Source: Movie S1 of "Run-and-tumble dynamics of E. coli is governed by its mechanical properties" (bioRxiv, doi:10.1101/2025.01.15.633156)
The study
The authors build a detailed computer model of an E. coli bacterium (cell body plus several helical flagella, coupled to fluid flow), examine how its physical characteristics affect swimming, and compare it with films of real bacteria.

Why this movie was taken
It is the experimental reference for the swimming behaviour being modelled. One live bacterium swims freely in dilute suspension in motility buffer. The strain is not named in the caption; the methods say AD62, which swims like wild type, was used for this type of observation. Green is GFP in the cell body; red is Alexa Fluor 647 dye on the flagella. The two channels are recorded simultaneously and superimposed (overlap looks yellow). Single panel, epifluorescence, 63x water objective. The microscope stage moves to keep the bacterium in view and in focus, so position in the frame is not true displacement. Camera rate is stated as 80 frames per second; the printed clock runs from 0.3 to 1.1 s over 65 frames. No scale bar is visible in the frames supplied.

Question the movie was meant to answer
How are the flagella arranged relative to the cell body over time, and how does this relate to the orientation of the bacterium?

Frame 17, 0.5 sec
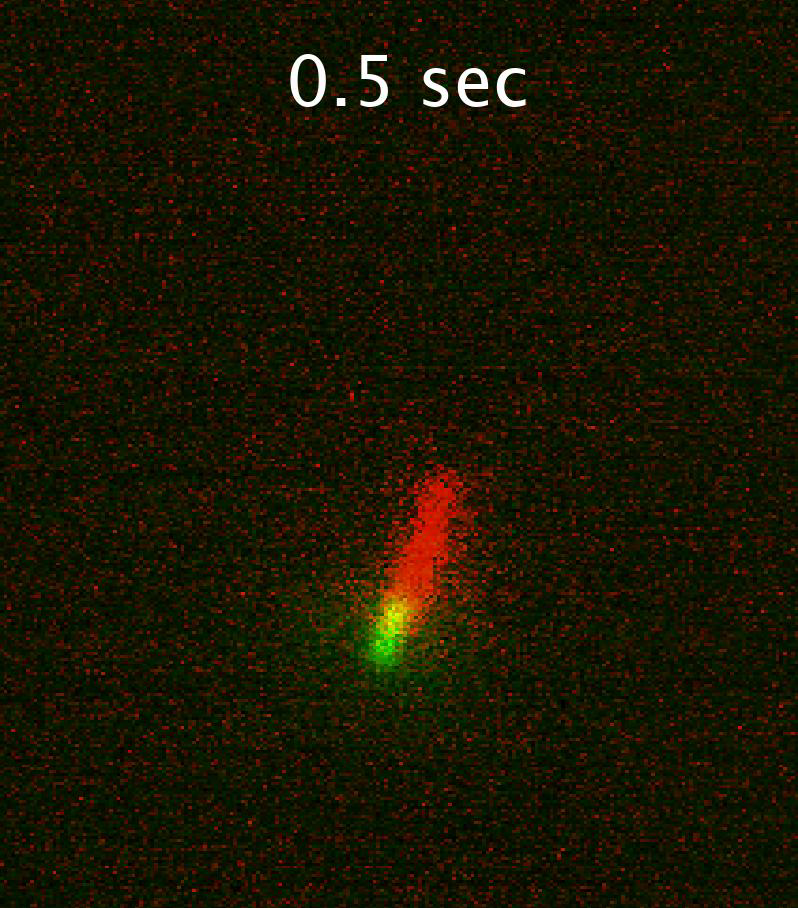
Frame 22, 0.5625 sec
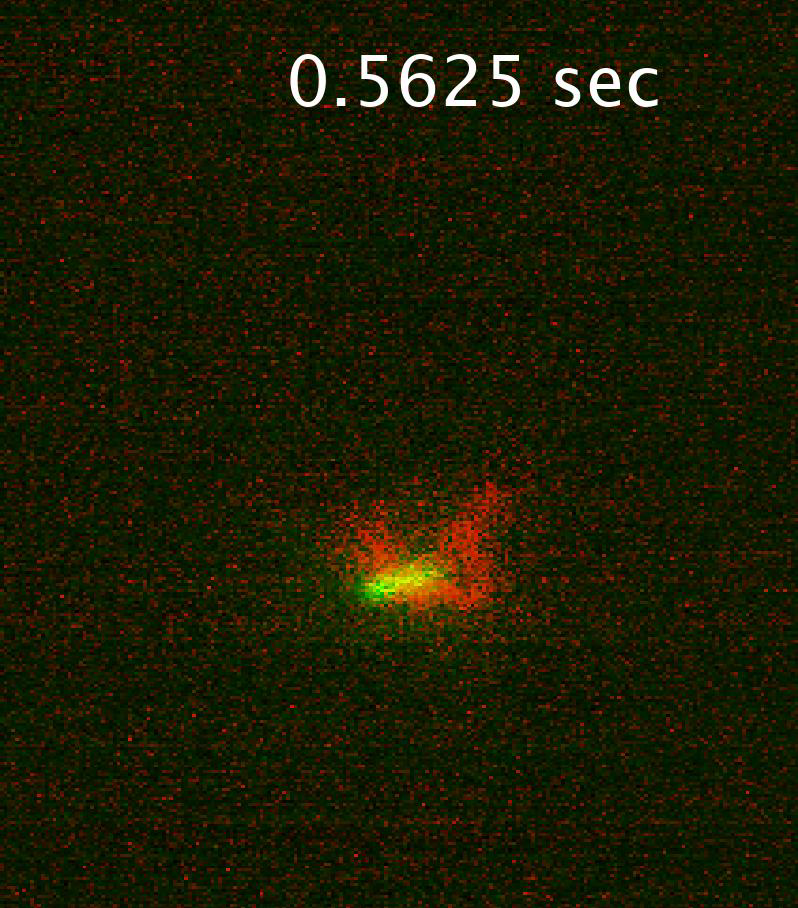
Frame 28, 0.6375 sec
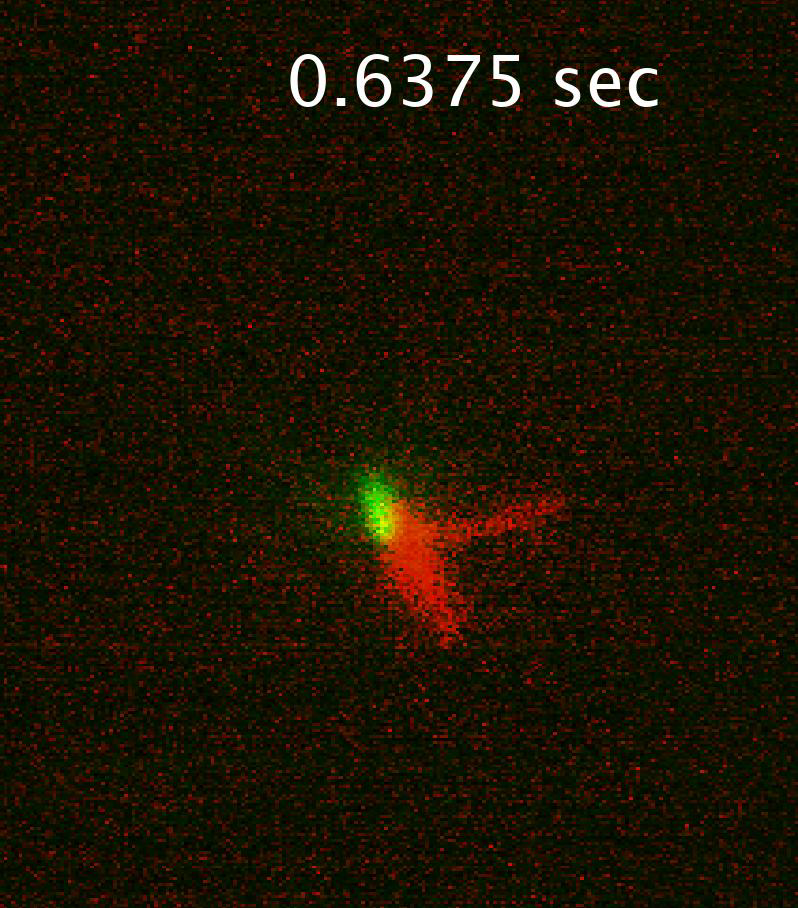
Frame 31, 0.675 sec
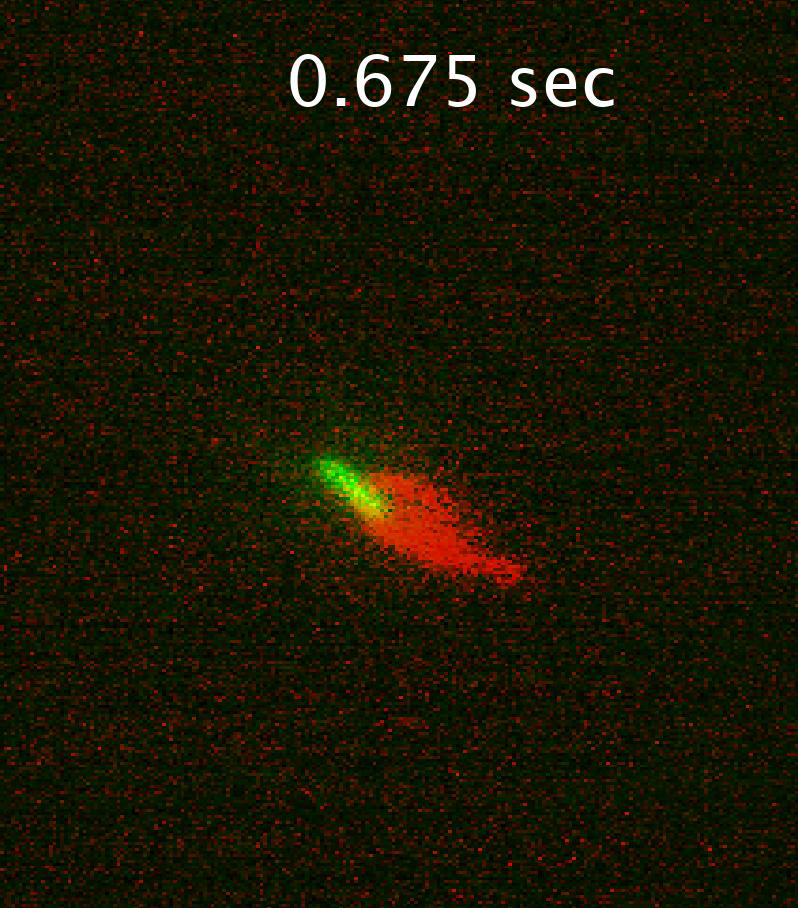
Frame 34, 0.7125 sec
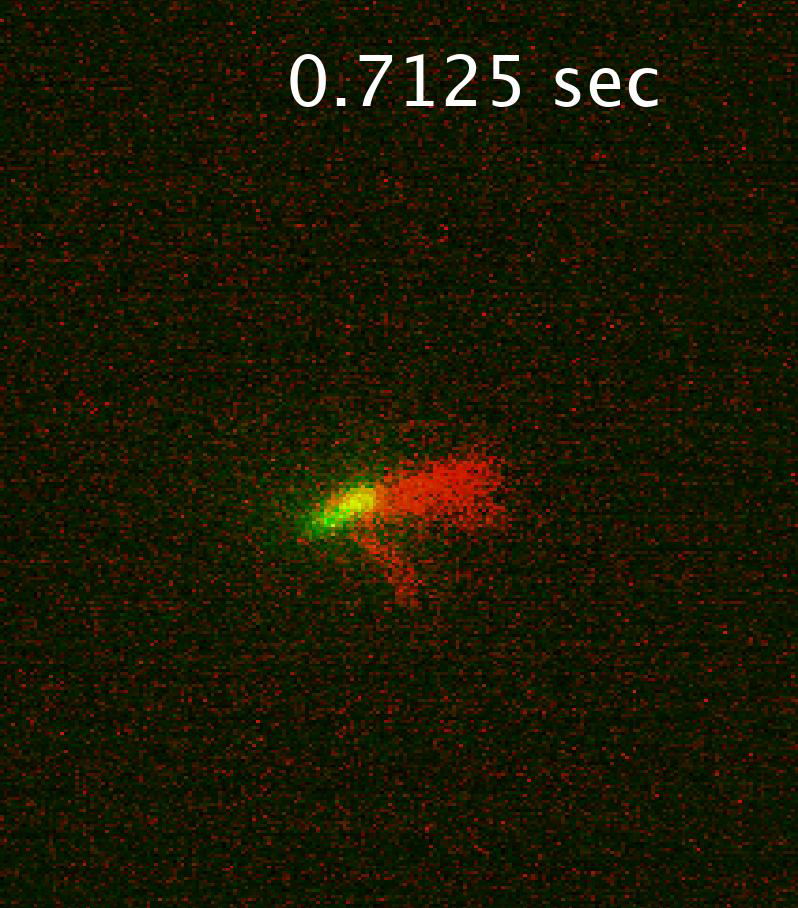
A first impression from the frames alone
The body reaches its new heading the long way round, while one filament strand turns the short way. Seen: adding the one-way turns followed in the notes (about 120-125, 85-90 and 40 degrees), the body turns roughly 250 degrees in one image sense between 0.5 and 0.675 s. The tail direction ends only about 100 degrees from where it started, measured the other way. The thin strand swings the short way, from roughly the old bundle direction toward the new tail, while another arm sweeps round with the body. Filament groups therefore pass on opposite sides of the body and meet on its far side. Established: a free swimmer has no net torque, so body and filaments must turn against each other. Inference: net heading change may greatly understate how far the body spins in a tumble, and which filaments go which way may help set the new direction. The notes describe the turn piecewise and do not report the opposed routes.

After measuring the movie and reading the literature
Tumbling cell body turned the long way round
In one of five tumbling turns examined, securely, and in a second, probably, the bacterial body reached its new direction by the longer way round while the main bundle or strand of flagella ended up turned the other way.

Not testable here, said first: there is no pole marker, no view of hooks or motors, and too few tumbles for a rule. Of five turning events scored, one securely and one probably shows the body going the long way round.

When an E. coli tumbles, what is usually recorded is the angle between the run before and the run after. This film lets one ask how the body got there. Between 0.5 and 0.675 s the body axis turns anticlockwise from 72 to 320 degrees, 248 in all. No 12.5 ms step exceeds 39 degrees and the body is never end-on, so mistaking one pole for the other is unlikely. A rough 3D estimate gives a path of at least 269 degrees for a net change of 92-116.

Most filaments end up turned the other way. The main strand, continuous with the old bundle, turns 96 degrees clockwise by its own axis, after first following the body for about 13 degrees. The first reader named one such strand, but a second group also turns clockwise. A weaker arm sweeps anticlockwise with the body and all meet on the far side. The observation stands with that correction.

The interpretation is only partly supported. Zero net torque does not force body and filaments to oppose each other, because off-axis thrust can turn both together. The co-rotating arm, and a later turn of this cell in S13, show that it does.

Elsewhere the evidence is mixed. In S11 the body turns about 336 degrees against about 30 the other way, with some pole uncertainty. In S10 it turns 150 degrees and swings back, with the bundle first following it. S14 duplicates S11 and S13 contains this clip, so neither adds a replicate. The two-motor simulation S12 rocks over 100 degrees and returns. S16 was not opened.

The favoured explanation is inferred: a short body swivels on soft hooks while longer filaments turn less, and heading is fixed at re-bundling. PMC8291660, the nearest paper opened, reaches a similar picture from theory. What is left as new is a measured example, not a mechanism.

The source prints these frames in Fig. 1, but in the text and figures examined gives only before/after angles. The classic flagella-imaging papers could not be opened, so an earlier description is quite possible.

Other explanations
1) Wrong pole or undersampling in S1 (about 4%): against, steps of 39 deg or less, no end-on frame, no blur. This rival is stronger for S11 (my estimate about 25%).
2) Large wobble or precession seen in projection (about 18%): for, wobble of about 20 deg per frame before the tumble and tilt up to about 57 deg; against, wobble alternates and this turn is one-way, mostly in the image plane, where the filaments also lie.
3) Filament swing only parallax (about 4%): against, own-axis fits turn the same way net.
4) Strand identities swap at f21-24 (about 10%): against, continuous ridge; for, single filaments are unresolved.
5) Splice or display effect (about nil): frame difference steady at 11-14; green peaks saturate, which hardly biases an angle.

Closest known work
Nearest opened: PMC8291660, tumble theory. Same: filament drag dominates and re-bundling through the hook sets heading. Differs: spherical body, theory only. Left as new: a measured single-cell example in which an elongated body covers 248 deg one way for about 112 deg net the other way, with one further probable example.
PMC12173490 (opened): published version of the source, before/after angles.
PMC3329434 (opened): tumbles as active rotational diffusion, so path and net angle may differ; no filaments.
PMC3917375 and PMC7326100 (abstract openings only).
Darnton 2007 and Turner 2000 (recalled) were not in the open collection under the ids tried; a search did not find Turner 2016. Novelty against them is untested.

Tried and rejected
S13 and S14 as replicates (duplicates). Strand angle about the body centre as the strand's turn (parallax; replaced by own-axis fits). S1 f31-44 as a clean second case (end-on at f38). Automated S12 trace for exact angles (steps up to 85 deg; only the coarse, visually checked swing is used). Own-axis fits of the second arm before f25 (contaminated by the neighbouring strand). An earlier reading that filaments stay nearly still, which the 96 deg strand turn in S1 contradicts.

